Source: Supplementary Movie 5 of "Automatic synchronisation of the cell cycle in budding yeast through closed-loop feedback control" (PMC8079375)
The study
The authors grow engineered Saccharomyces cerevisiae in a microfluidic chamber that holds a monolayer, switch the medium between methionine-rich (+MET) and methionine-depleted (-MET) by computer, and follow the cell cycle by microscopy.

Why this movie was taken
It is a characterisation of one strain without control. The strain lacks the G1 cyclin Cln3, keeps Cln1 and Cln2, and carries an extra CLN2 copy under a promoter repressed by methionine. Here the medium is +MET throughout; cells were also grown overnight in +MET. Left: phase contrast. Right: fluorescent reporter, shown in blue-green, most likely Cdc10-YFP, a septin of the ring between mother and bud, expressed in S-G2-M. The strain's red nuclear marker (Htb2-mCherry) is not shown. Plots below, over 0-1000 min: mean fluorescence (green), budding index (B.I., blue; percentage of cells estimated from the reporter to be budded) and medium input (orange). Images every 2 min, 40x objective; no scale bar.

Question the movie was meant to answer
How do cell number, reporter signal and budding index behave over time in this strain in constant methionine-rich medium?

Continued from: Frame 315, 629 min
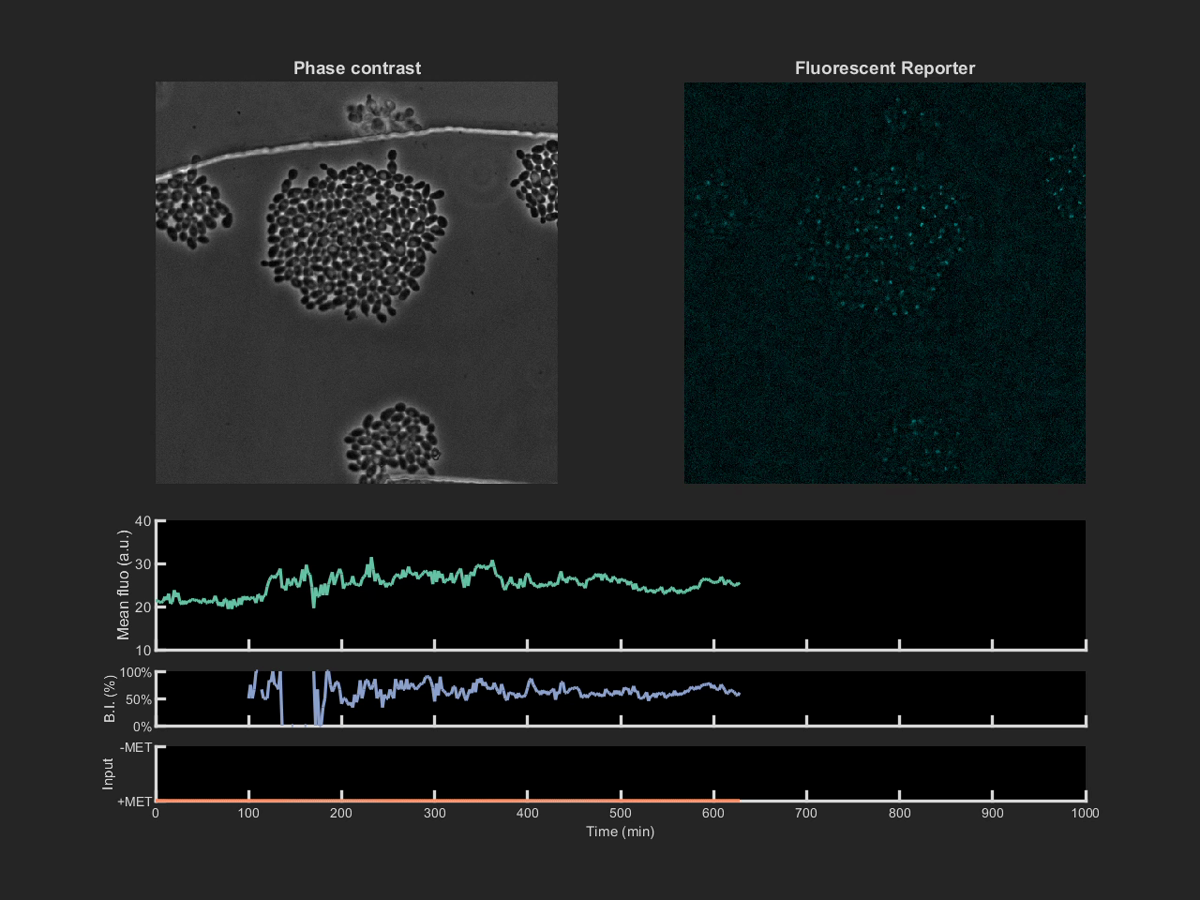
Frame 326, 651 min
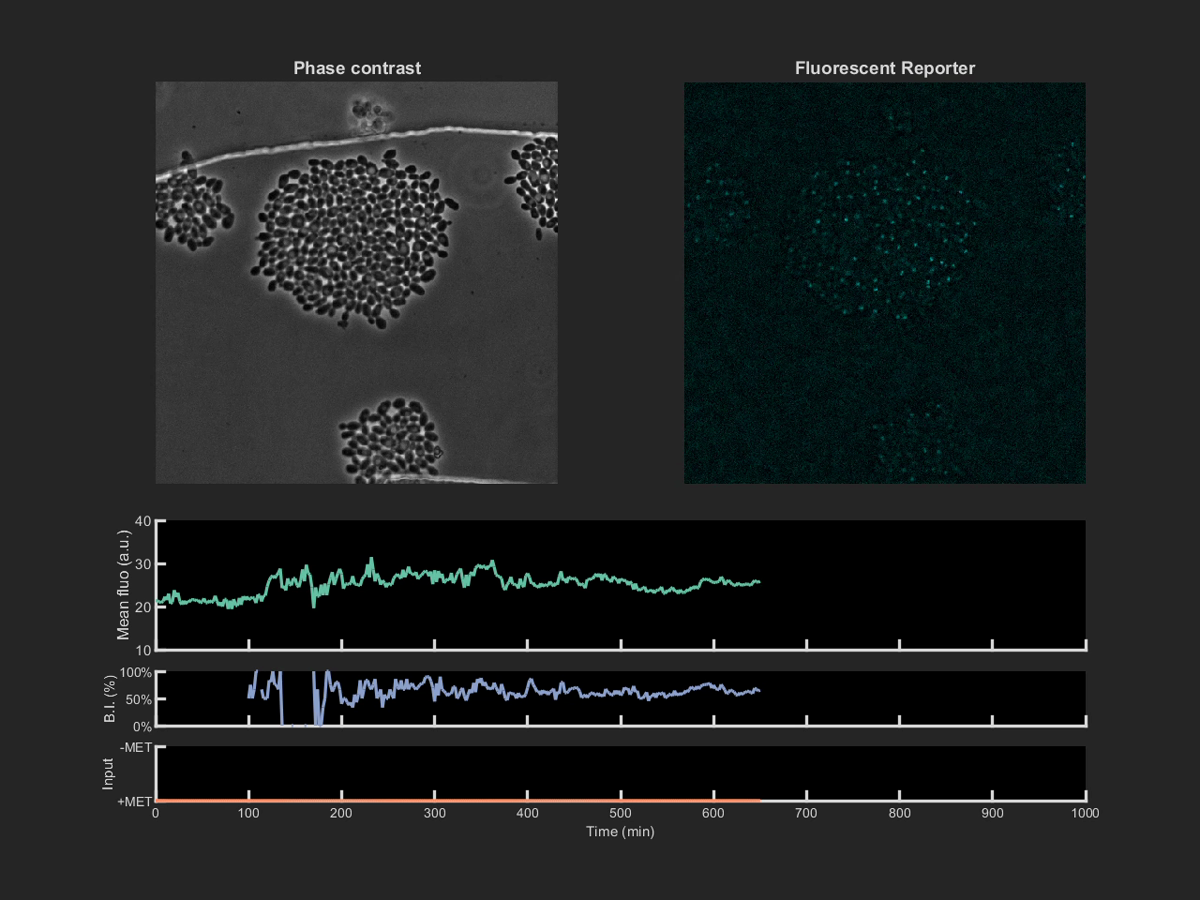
The central colony keeps growing at its recent pace, with no shared cell-cycle step. Its outline expands by very roughly 10-20% in 22 minutes as buds enlarge and cells push outward, in line with the doubling of area over the previous two hours. The lower-wall family gains little, and the granular cell at its edge neither recovers nor spreads its damage to neighbours, so any death looks isolated.

Spots, probably Cdc10 rings, remain scattered through the colony, as expected when cells pass Start at different times, presumably on native Cln1 and Cln2. Budding index recovers only from about 58-60% to 65%, and mean fluorescence stays near 25-26 units. The earlier rise to about 75-78% has therefore not been followed by a deep trough, which argues against strong synchrony.

Beyond the upper wall, about half of the pale cells vanish abruptly between 641 and 643 min, too fast for a cell-cycle effect; flow probably carried them off.

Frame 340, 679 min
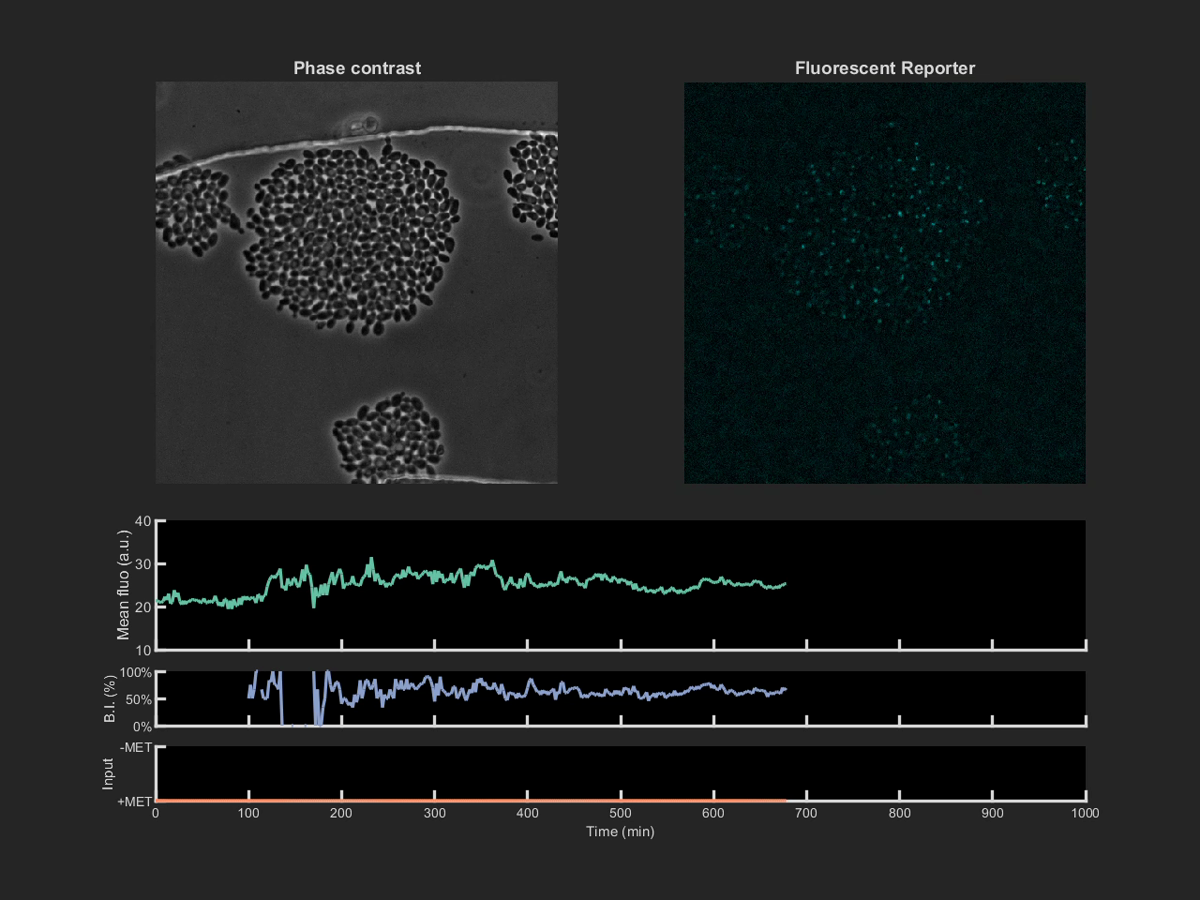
The central colony keeps growing as an asynchronous population and is now filling its free space: its outline widens by roughly 10-15% in 28 minutes. A bud-bearing cell on its upper edge is pushed up to the chamber wall by about 669-679 min, and the gap to the left-edge family nearly closes. In a monolayer, buds enlarging inside the colony can only make room by shoving neighbours outward. The rim has plenty of buds, but the interior also carries many spots, probably Cdc10 rings, so cells in the packed centre still seem to pass Start, presumably on native Cln1 and Cln2. I see no sign yet that crowding or nutrient depletion arrests them.

The lower-wall family also expands modestly. Budding index dips only to about 60% before returning to 65-68%, and mean fluorescence stays near 25 units, which strengthens the case for a steady mix of stages after the 595 min rise.

Beyond the upper wall, most remaining pale cells vanish between 675 and 679 min, again probably by flow.

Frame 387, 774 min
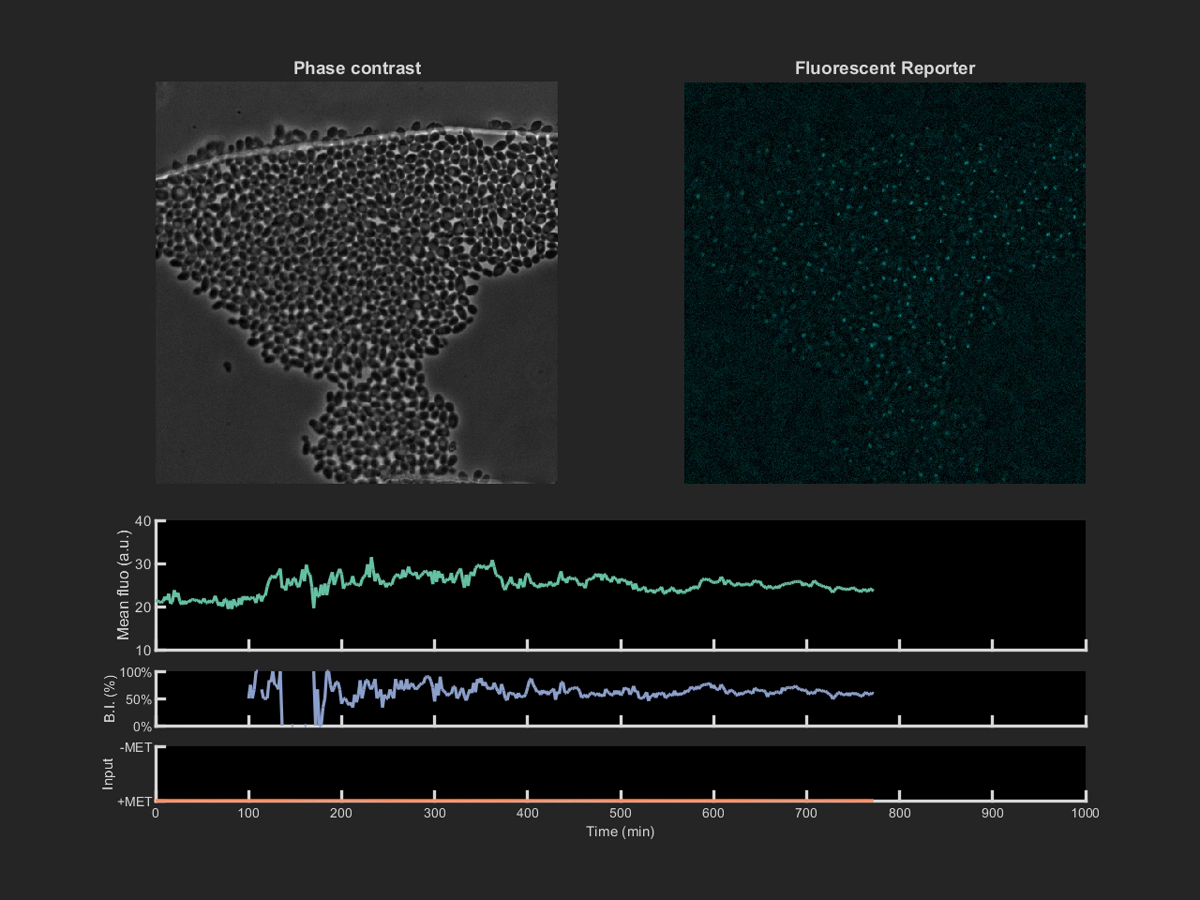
The families have grown into one continuous layer, and the strain keeps multiplying without Cln3 and with the extra CLN2 presumably repressed. The central colony joins the left family by about 695-711 min, touches the right family from about 723 and merges broadly by 741; the lower-wall family follows between 766 and 774. Cell-covered area rises very roughly 1.6-fold in 95 minutes, close to the recent pace, though cells pushed in or out of view blur this estimate.

Dividing cells press outward until more and more appear just beyond the upper boundary, now along much of its length from about 725 min, where earlier only the upper-left family had crossed it. This supports reading the boundary as the edge of the shallow chamber, leading to deeper flow.

Spots, probably Cdc10 rings, remain throughout the packed interior, so crowding has not visibly arrested Start. Budding index peaks near 70% around 685-710 min, then settles at about 58-60%, and mean fluorescence eases to about 24 units. Both drifts are small, so the stage mix stays nearly steady; a slight focus change or mild crowding effect could contribute.

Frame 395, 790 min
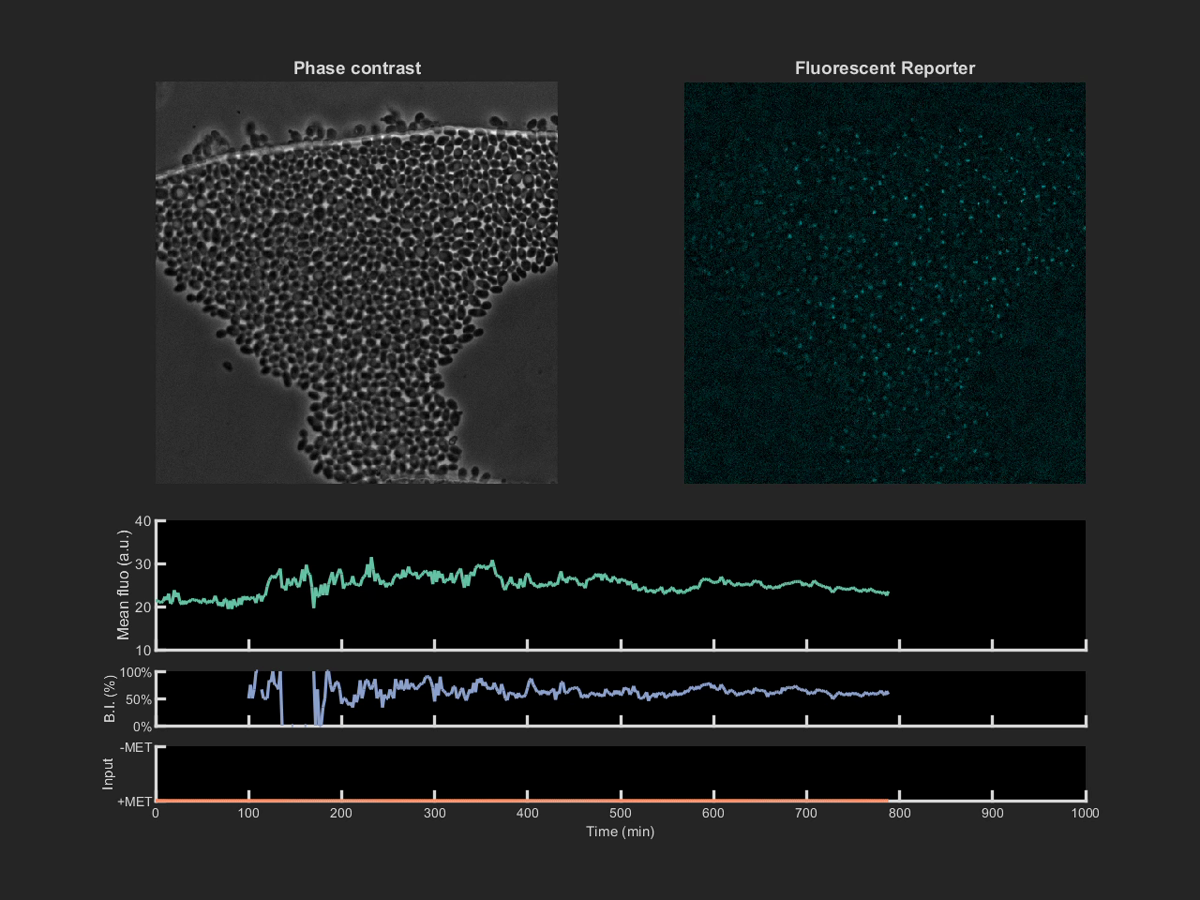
The packed layer keeps growing, and the pressure from its enlarging buds now finds two outlets. The junction with the lower-wall family, a narrow waist at 774 min, fills in and broadens as cells are pushed into the notches on either side. At the upper boundary, the single row of escaped cells becomes clumps reaching further out, which supports reading this as an open edge. Cells lost there will make the layer's area an increasingly poor measure of division. Sixteen minutes is only about a fifth of the estimated cycle, so much of this change is probably displacement rather than new births.

Spots, probably Cdc10 rings, stay scattered through the interior, and budding index holds near 60%, so Start and division seem to remain balanced without Cln3 in +MET. Mean fluorescence slips from about 24 to 23 units without a matching fall in budding index. That favours slightly dimmer signal per cell, perhaps from a focus shift, over fewer cells in S-G2-M.

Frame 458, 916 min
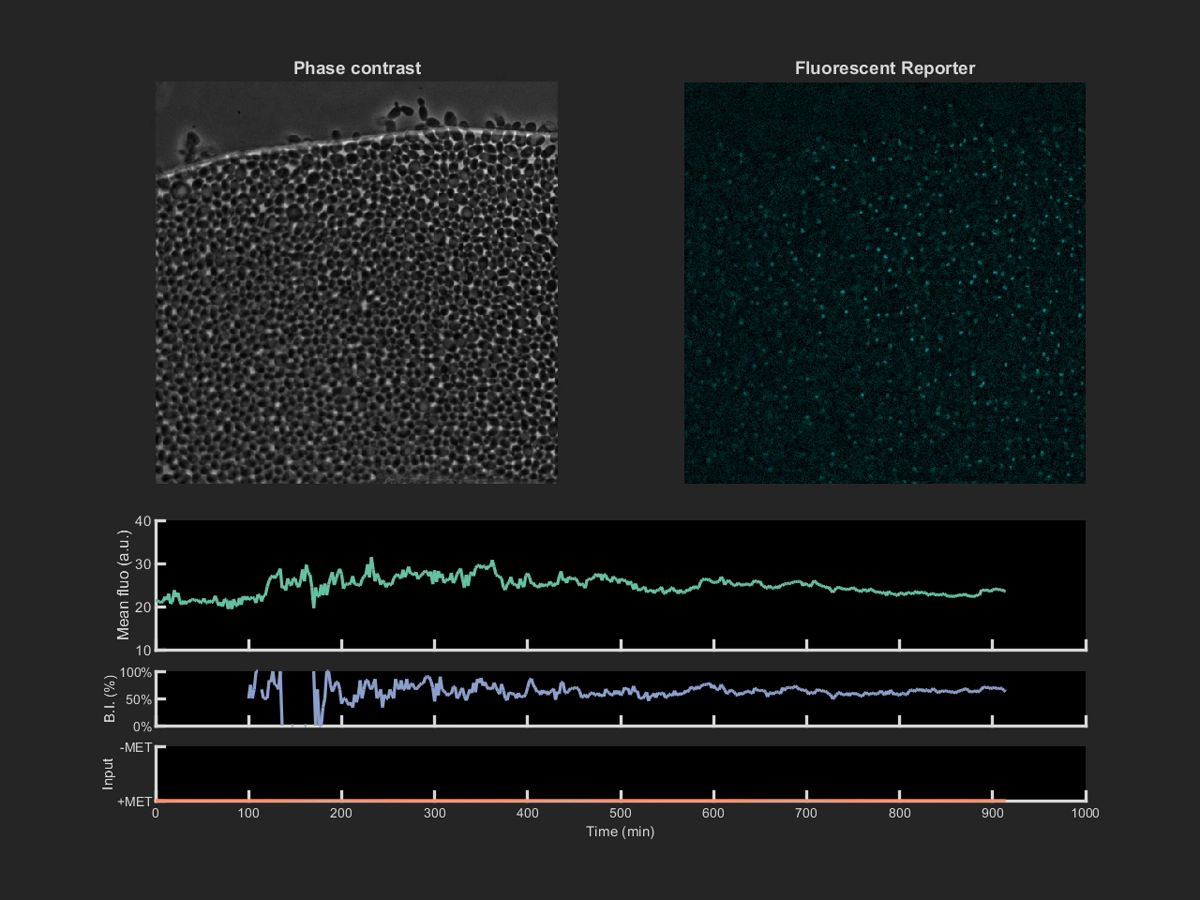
The dividing cells have now filled the visible chamber, so pressure from new buds must push cells out of view or over the upper edge. Cells close the notch on the right by about 894 min and the one on the left by 916. Covered area grows only about 1.5-fold in 126 minutes, but with cells leaving, this understates division and is not evidence that cycling has slowed. Clumps beyond the upper edge disappear and new ones replace them, as expected if flow strips away cells squeezed from an open boundary.

Spots, probably Cdc10 rings, still dot the packed interior, although they look fainter toward the left, perhaps from uneven focus or illumination. Budding index drifts from about 60% to nearly 70% near 900 min, then about 65%, so confluence has caused no evident G1 arrest, even without Cln3. Mean fluorescence sags to about 22.5 units, then rises to 24 around 885-895 min. That step is abrupt and outpaces the small budding rise, so a focus shift is likelier than a synchronous S-G2-M wave.

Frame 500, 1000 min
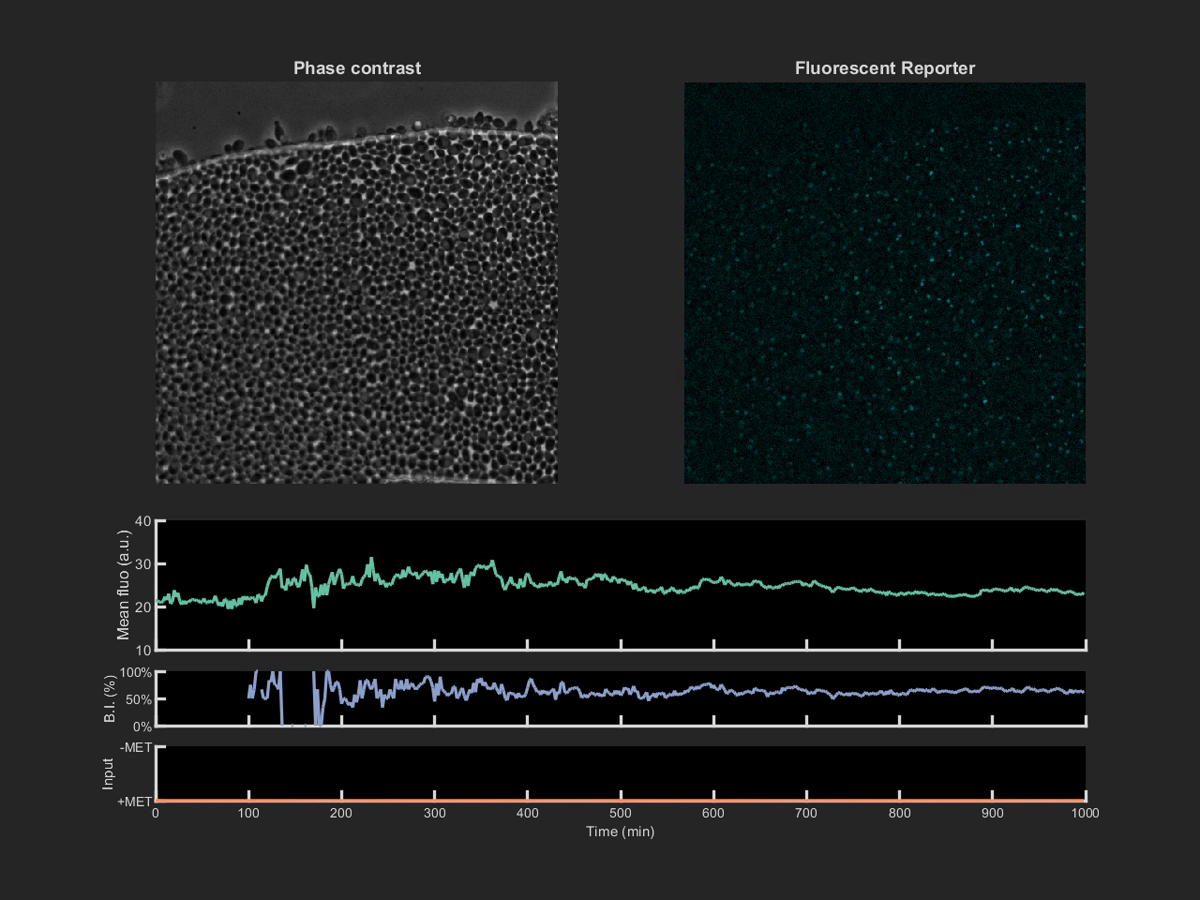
The filled chamber now works as a steady outflow: cells inside keep budding, and the excess is pushed out. Clumps beyond the upper edge vanish and are replaced by others, while packing just inside its left part loosens around 944-958 min and closes again by 972-986. Cells probably slipped out there and neighbours were pushed into the gaps. With the visible chamber full, births no longer show as added area.

Spots, probably Cdc10 rings, persist throughout the layer, so Start continues without evident crowding arrest. Budding index eases from nearly 70% to about 62%, and mean fluorescence from about 24.5 to 23 units. Their shared gentle rise and fall makes a slight shift in stage mix more plausible than I allowed at 916 min, but not strong synchrony.

Over the whole movie, budding index settles near 60-70%, its early swings exaggerated by few scored cells. Cln3 is therefore dispensable for asynchronous proliferation in +MET, presumably through native Cln1 and Cln2, though leaky expression of the extra CLN2 cannot be excluded.

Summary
These yeast cells repeatedly pass Start, bud and divide without Cln3, presumably because native Cln1 and Cln2 drive Cdk1 while methionine represses the extra CLN2. For about 100 min the founders grow without budding: larger cells gain roughly 1.6-1.7 times in projected area, while the small bodies attached to them, probably undetached daughters, hardly enlarge. This fits a long G1. Five founders then bud between about 110 and 142 min, with spots, probably Cdc10 rings, at the new junctions; one founder collapses at 138 min, and one newborn bursts near 286. Around 162-204 min rings vanish as pairs divide, then return before the next buds, as expected for septins that disassemble around cytokinesis and mark the next bud site. Families lose step, merge into a colony by about 571 min and form one layer by 774. The visible chamber is full by about 916 min, and buds push cells over its upper edge, first at the upper left from about 293. Spots persist to 1000 min, so crowding causes no evident G1 arrest. Founders bud again after roughly 70-100 min, whereas covered area doubles in about 115-135 min.

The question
The movie answers this partly: clearly for overall behaviour, less so for numbers. Cells increase from a handful at 0-164 min through separate families (317) and colonies (651) to a full chamber (1000). No count is plotted, and outflow hides births late on. Budding index swings from 0 to 100% before about 200 min while buds are visible, so those values are unreliable. It then narrows and mostly stays near 60-70%, with scattered spots, indicating unsynchronised cycling. Mean fluorescence starts near 21, varies mostly between 25 and 30, then settles near 23-24 units; focus or background may contribute. In the paper's closed-loop movie of cycling cells, budding index instead swings repeatedly between roughly 45 and 90% until about 700 min, so the flat trace here is not a limit of the assay. Without a wild type or constant -MET, the effects of Cln3 loss and of repression cannot be measured.

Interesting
1. Founders recover unevenly, and size seems to matter. The larger ones bud after about 110-142 min of growth, but the smallest buds only near 360 min, after growing about fivefold in area, and the small partner of the dead founder near 387. Size-limited G1 fits; overnight culture and loading stress could add delay. Measure single-cell volume and Whi5 nuclear exit in CLN3 and cln3 cells loaded identically.

2. In four families, founder and first daughter begin their next buds or rings within about 15 min of each other; in the fifth, with a smaller founder, the daughter lags about 40 min. In wild type, Ace2 and Ash1 lower CLN3 expression in daughters, delaying their Start (PMC2756959), and losing Cln3 removes that route. Yet published cln3 daughters still have longer G1 than mothers, 36 against 18 min (PMC4016136), so large daughters are the likelier cause here. Confidence is low from so few pairs. Compare mother and daughter G1 against birth size in many pedigrees, with and without CLN3.

3. Budding index peaks weakly near 592 and 684 min, about one founder cycle apart, with matching small rises in mean fluorescence. This could be fading synchrony from shared ancestry, but the late trace shows no reliable repeat at that interval, and focus changes could mimic it. Test replicate chambers, using nuclear Htb2-mCherry as an independent phase measure.

